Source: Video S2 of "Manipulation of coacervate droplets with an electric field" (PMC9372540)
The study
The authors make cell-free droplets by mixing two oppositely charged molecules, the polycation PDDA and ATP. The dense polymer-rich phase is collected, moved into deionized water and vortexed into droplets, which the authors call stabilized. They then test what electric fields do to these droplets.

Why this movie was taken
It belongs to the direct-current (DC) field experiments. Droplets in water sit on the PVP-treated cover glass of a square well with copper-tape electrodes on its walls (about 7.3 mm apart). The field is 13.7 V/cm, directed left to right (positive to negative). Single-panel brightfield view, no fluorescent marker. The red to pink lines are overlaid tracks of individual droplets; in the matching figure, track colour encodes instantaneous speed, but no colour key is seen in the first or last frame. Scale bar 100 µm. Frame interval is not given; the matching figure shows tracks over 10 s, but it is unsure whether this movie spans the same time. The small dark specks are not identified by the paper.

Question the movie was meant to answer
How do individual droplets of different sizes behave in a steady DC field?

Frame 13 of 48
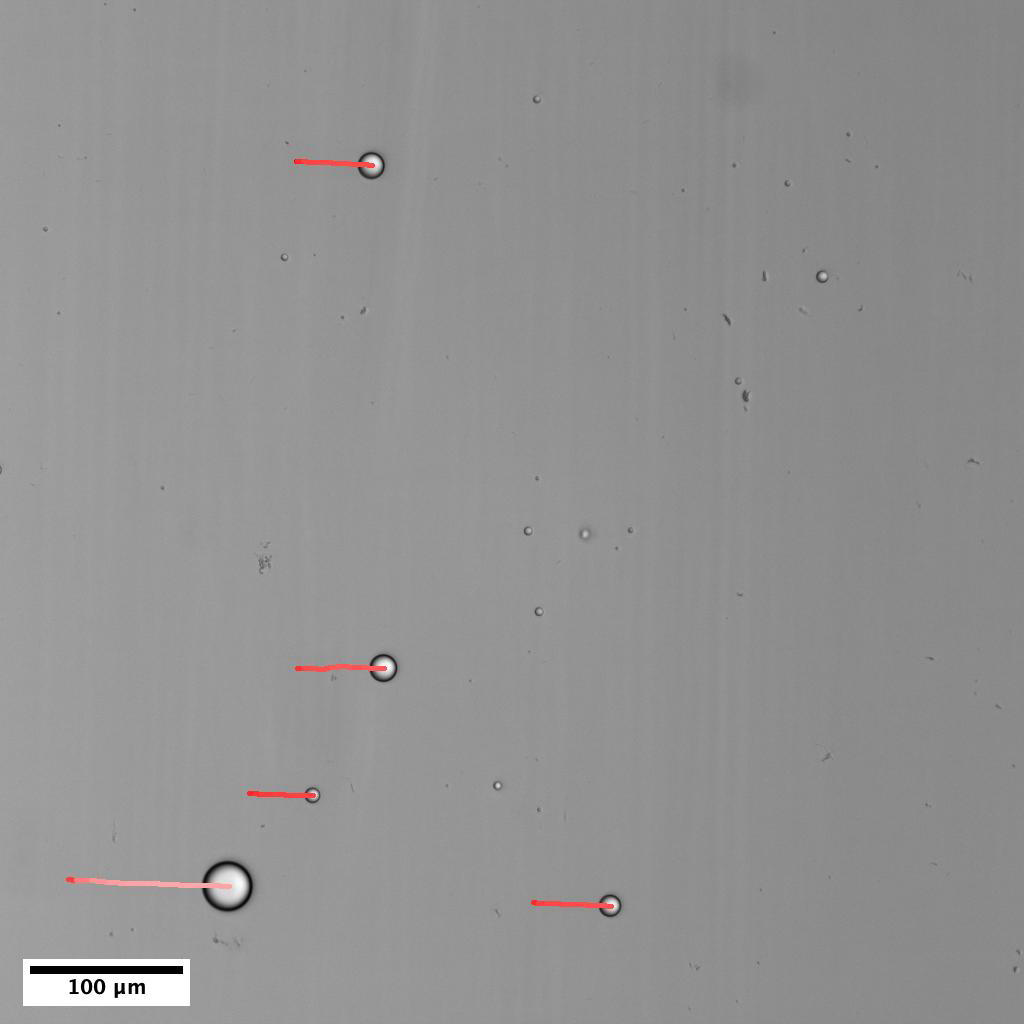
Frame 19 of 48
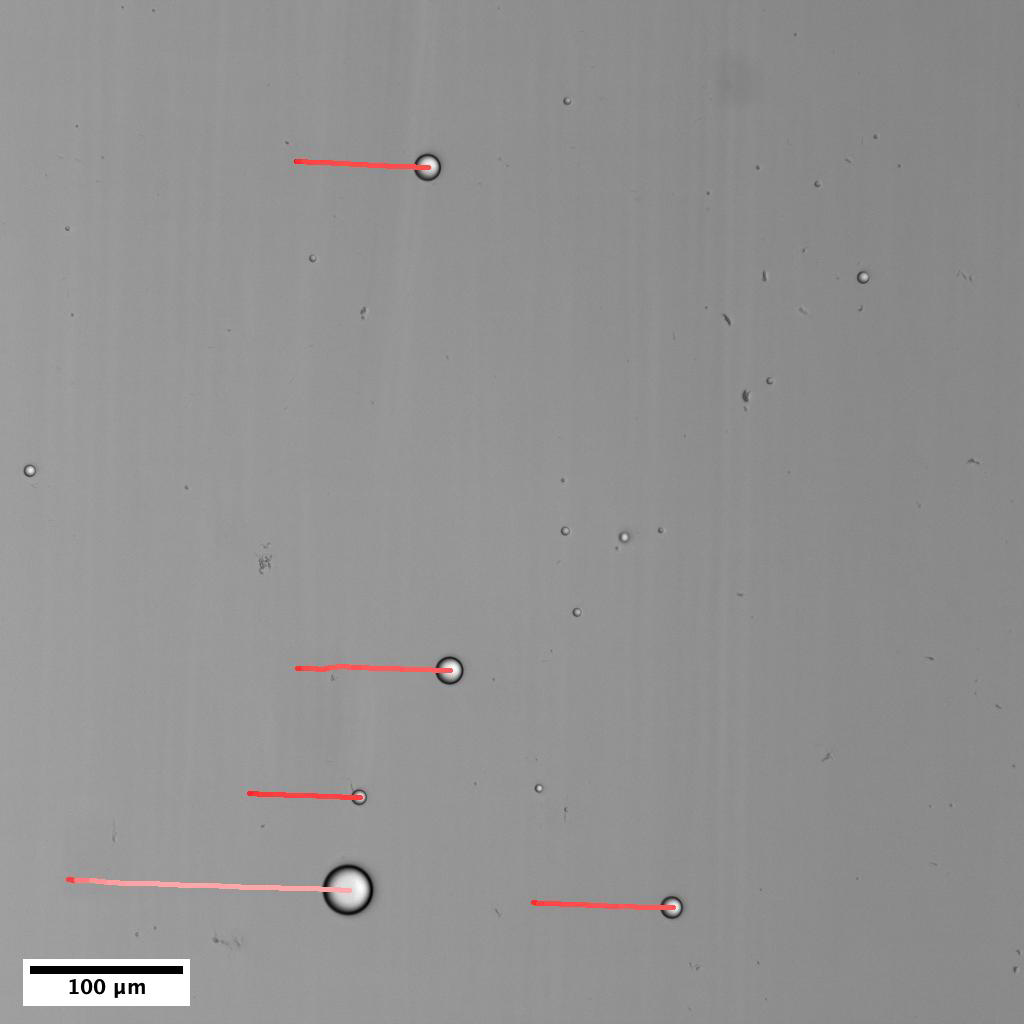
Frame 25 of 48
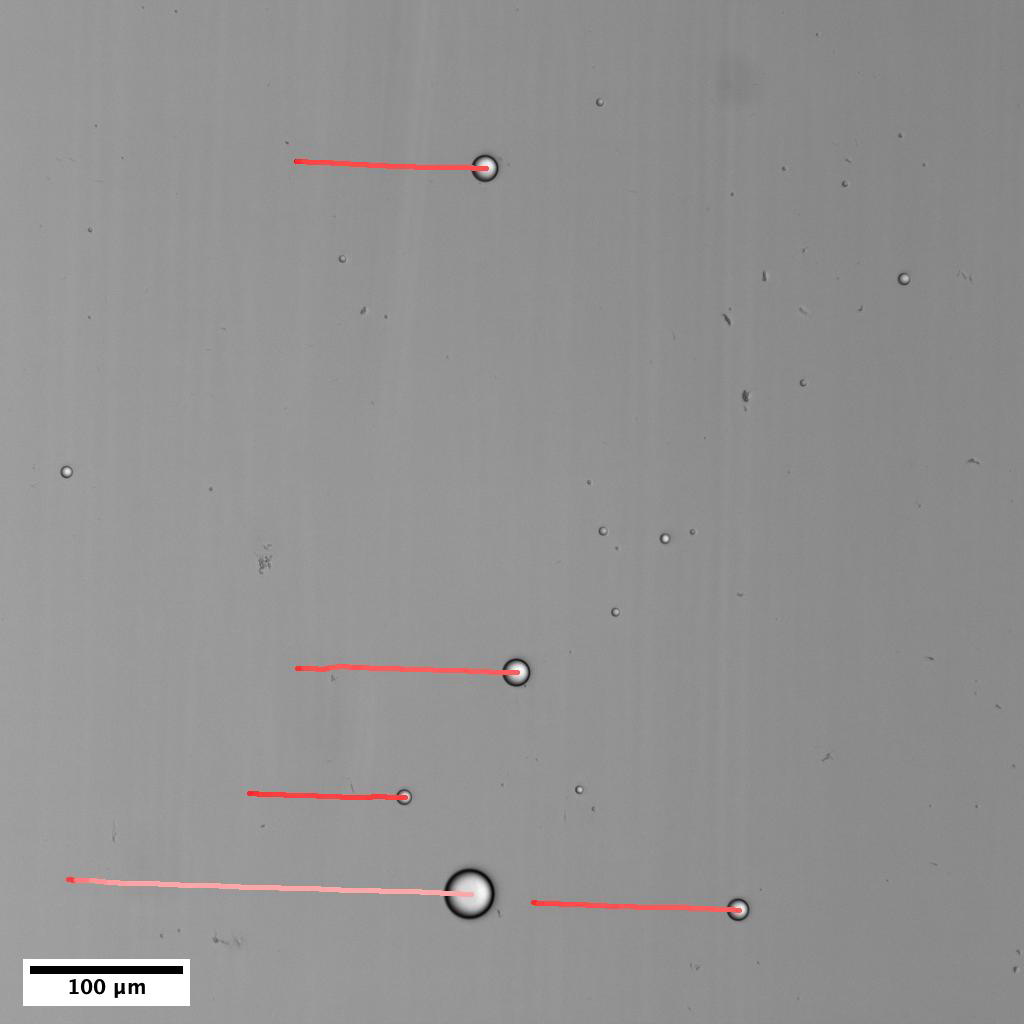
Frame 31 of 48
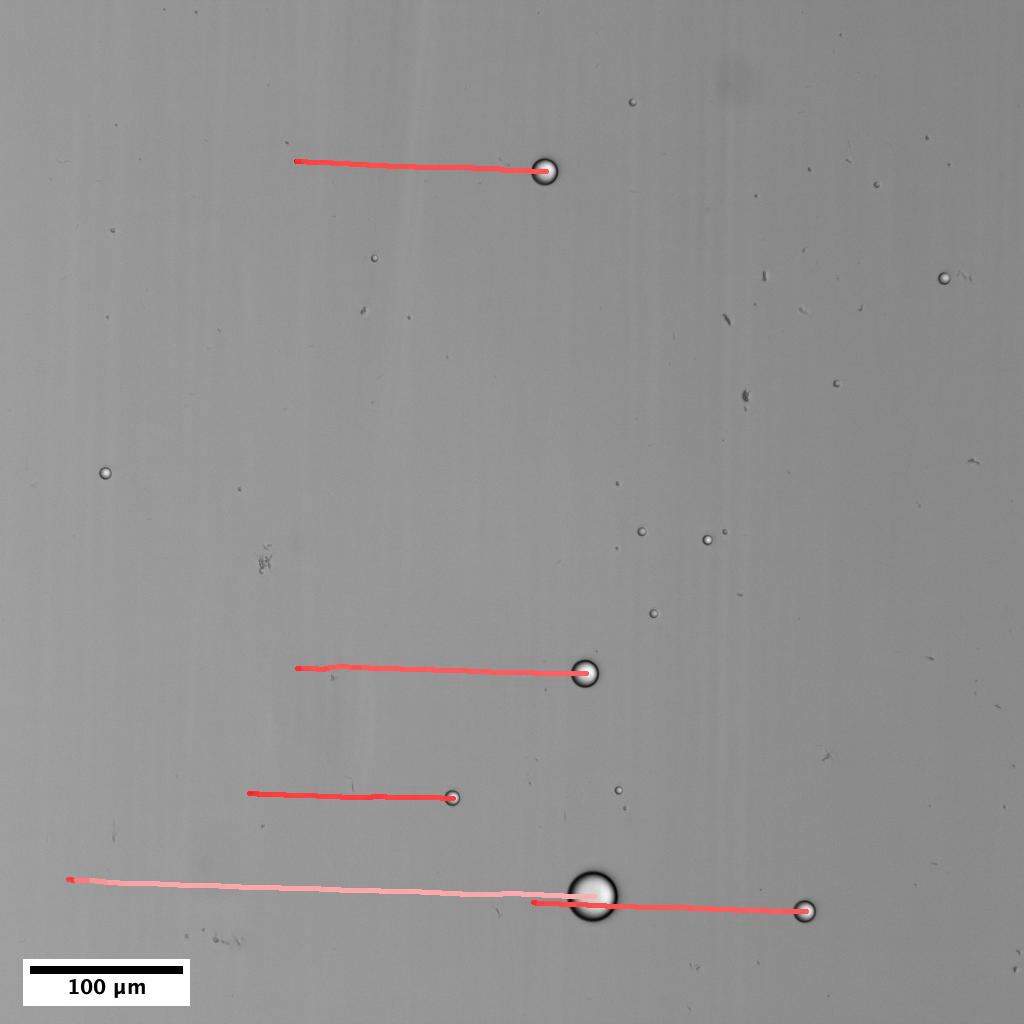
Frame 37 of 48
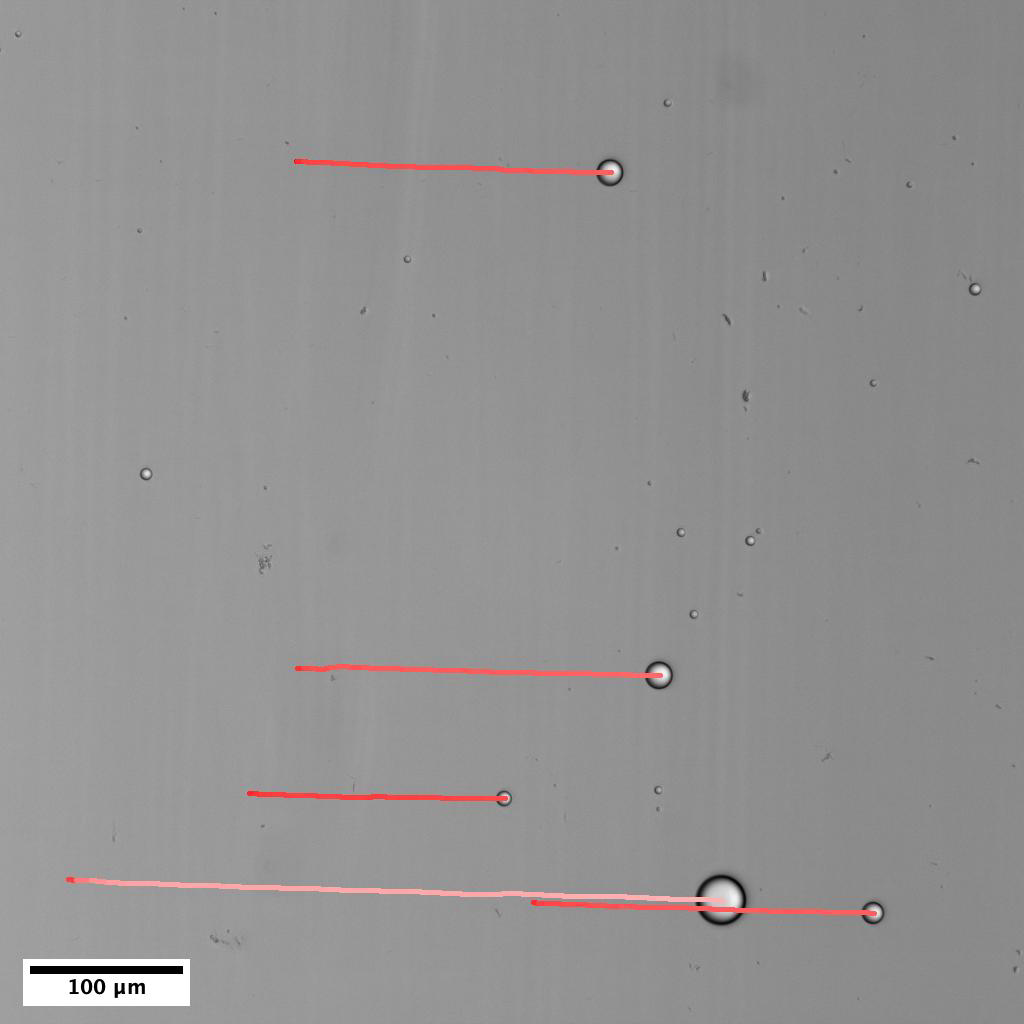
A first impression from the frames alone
Speed rises almost linearly with diameter although the droplets should have a stiff skin. Seen: once steady, per-frame speeds are about 3-4 µm near 5 µm diameter, 5-6 µm at 10 µm, about 7 µm at 15 µm and 13-15 µm at 32 µm. No plateau appears, and the trend extrapolates to a non-zero speed at zero size. Established: thin-layer electrophoresis of rigid particles is size-independent, while a fluid charged interface can add a term proportional to radius. A finite screening layer changes mobility by at most about 1.5-fold, less than the roughly fourfold range here. Inference: there is a tension, because the crosslinked skin thought to block fusion should also immobilize the interface. Either the skin stays fluid in the plane, or the cause lies elsewhere. One alternative not in the notes is surface conduction in deionized water, which slows small droplets most. It can only lower speed below the rigid-particle limit, whereas a fluid interface can exceed it. If the movie spanned about 10 s (unconfirmed), the largest droplet would be about twice the rigid limit for +25 mV. The 17-18 µm pair falls below the line and only one droplet is very large.

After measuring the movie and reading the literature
Bigger coacervate droplets drift faster: already plotted
In a steady electric field larger droplets do drift faster, but the source paper already plots this, a 2024 paper explains it by the droplets being liquid, and the claimed doubling over the hard-sphere speed limit came from a wrong guess at the movie's timing.

The droplets in this movie are liquid polymer drops thought to carry a thin crosslinked skin that stops fusion. The first reader saw larger ones drift faster and asked how a stiff-skinned drop could do that. What cannot be tested here is the skin itself: these files hold no measure of its mobility on a moving droplet, and my height test failed.

The trend is seen. Sixteen of 16 fitted droplets, 2.3 to 34 µm, moved at 2.75 to 13.7 µm per frame, slope 0.304±0.019, with a non-zero intercept (R2 0.95). Static specks do not move. But only one droplet exceeds 20 µm; without it the slope is 0.244. All 16 sped up through the movie, by a median of about 16%, so speeds are not quite steady.

Timing matters most. Track colours read on the Fig. 3B key give 0.52 s per frame, a movie of about 24.5 s. The largest droplet moves at about 26 µm/s, against a rigid limit of 29 for the paper's 27 mV. Nothing here or in Fig. 3C exceeds that limit, so 'twice the limit' fails. Surface conduction is not thereby rescued; its estimated strength is under 1%.

In one droplet of the internal-flow movie, tracers are still with the field off. With it on, the core streams against the drift in 4 of 4 windows at about 42 µm/s. Near the edge, 7 of 8 windows run forward and one runs backward, with many spurious matches, so surface mobility is suggested only. The authors infer a skin of a few molecular lengths, which would ease the tension.

The paper itself plots the trend, with slopes 0.32, 0.61 and 0.90; mine is 0.58 per second. The nearest other paper, PMC11053090, cites it, reproduces it and explains it by fluidity; gel-like condensates lose the effect. Its formula with my fit needs a viscosity ratio of 39-118, against a measured 130 or so.

Several measurements go against that formula. Fig. 3C intercepts run from negative to about +9 µm/s (by eye). My intercept implies 3.9 mV, not 27. The sm13 droplet drifts at 3-7 µm/s where Fig. 3C predicts about 22. The circulation seems opposite to a conducting drop's (recalled theory). Liquid-drop behaviour stays the likeliest main cause (about 55%), with the mechanism untested. The finding is already in print and scores low.

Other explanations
1. Surface conduction slowing small droplets. For: all speeds here and in Fig. 3C lie below the rigid limit for 27 mV (15, 30, 45 µm/s at 7.1, 14.2, 21.4 V/cm; maxima about 9.5, 27, 38), the first reader's own sign for it. Against: estimated Dukhin number only 0.0003-0.006 and no plateau. About 5%; higher if the true zeta potential is much larger.
2. Surface charge with plain Stokes drag (authors' formula). For: speed proportional to size. Against: ignores counter-ion screening and gives no intercept; the authors call the fit 'probably coincidental'. About 5%.
3. Drift from polarization or field-driven internal flow (authors). For: core flow is about 6-14 times droplet speed. Against: induced-polarization drift would normally scale as field squared, while slopes scale linearly. About 18%; overlaps with the best explanation.
4. Wall effects (gap drag, or shear sampled at droplet height). For: droplets sit on glass, and small ones move several times slower than the reported zeta potential implies. Against: shear of about 1.2 s^-1 is implausible over a millimetre-deep well (inference). Untested here. About 17%. Uniform glass-driven flow can change only the intercept.
5. Measurement artefact. Static specks are still and diameters span more than tenfold: rejected for the trend; sizes below 4 µm are uncertain.

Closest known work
Nearest: PMC11053090 (Nat Commun 2024, opened). Same: cites this paper's PDDA-ATP size-linear speeds, finds the same in peptide and protein condensates and attributes it to their fluid nature (Ohshima formula). Polystyrene beads gave a steady speed and the expected zeta potential, and flow was checked by height. Gel-like RNA/peptide condensates lacked the size dependence until salt was added, close to the proposed skin/fluidity test. Different: unstabilized droplets, saltier buffer, no skin.
PMC9372540 (source, opened): same data and trend; area-charge explanation, later qualified.
PMC4756681 (opened): polylysine-DNA droplets in strong fields; vacuoles and movement, no speed-size law in the passages read.
PMC12734462, PMC12294635, PMC13115679 (openings only): theory of oil-drop electrophoresis with mobile interfaces.
Left as new: only the unproven mismatch between circulation direction and intercepts and the conducting-drop formula.

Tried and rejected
Stage drift: rejected. Ten-second timing: rejected by track colour, about 24.5 s. Speed above the rigid limit: rejected for zeta 27 mV. Surface conduction: too weak. First threshold detection gave poor diameters, replaced by edge profiles. One tracking script crashed after 13 droplets and was rerun. The out-of-focus height test locked onto nothing: inconclusive. For sm13, patch correlation and two-frame displacement histograms failed because the flow exceeded their range; three-frame tracks with a mirrored null worked for the core but remain noisy at the rim. Phase correlation was unreliable, replaced by edge-circle fitting. No search found a direct test of skin mobility on moving stabilized coacervates.

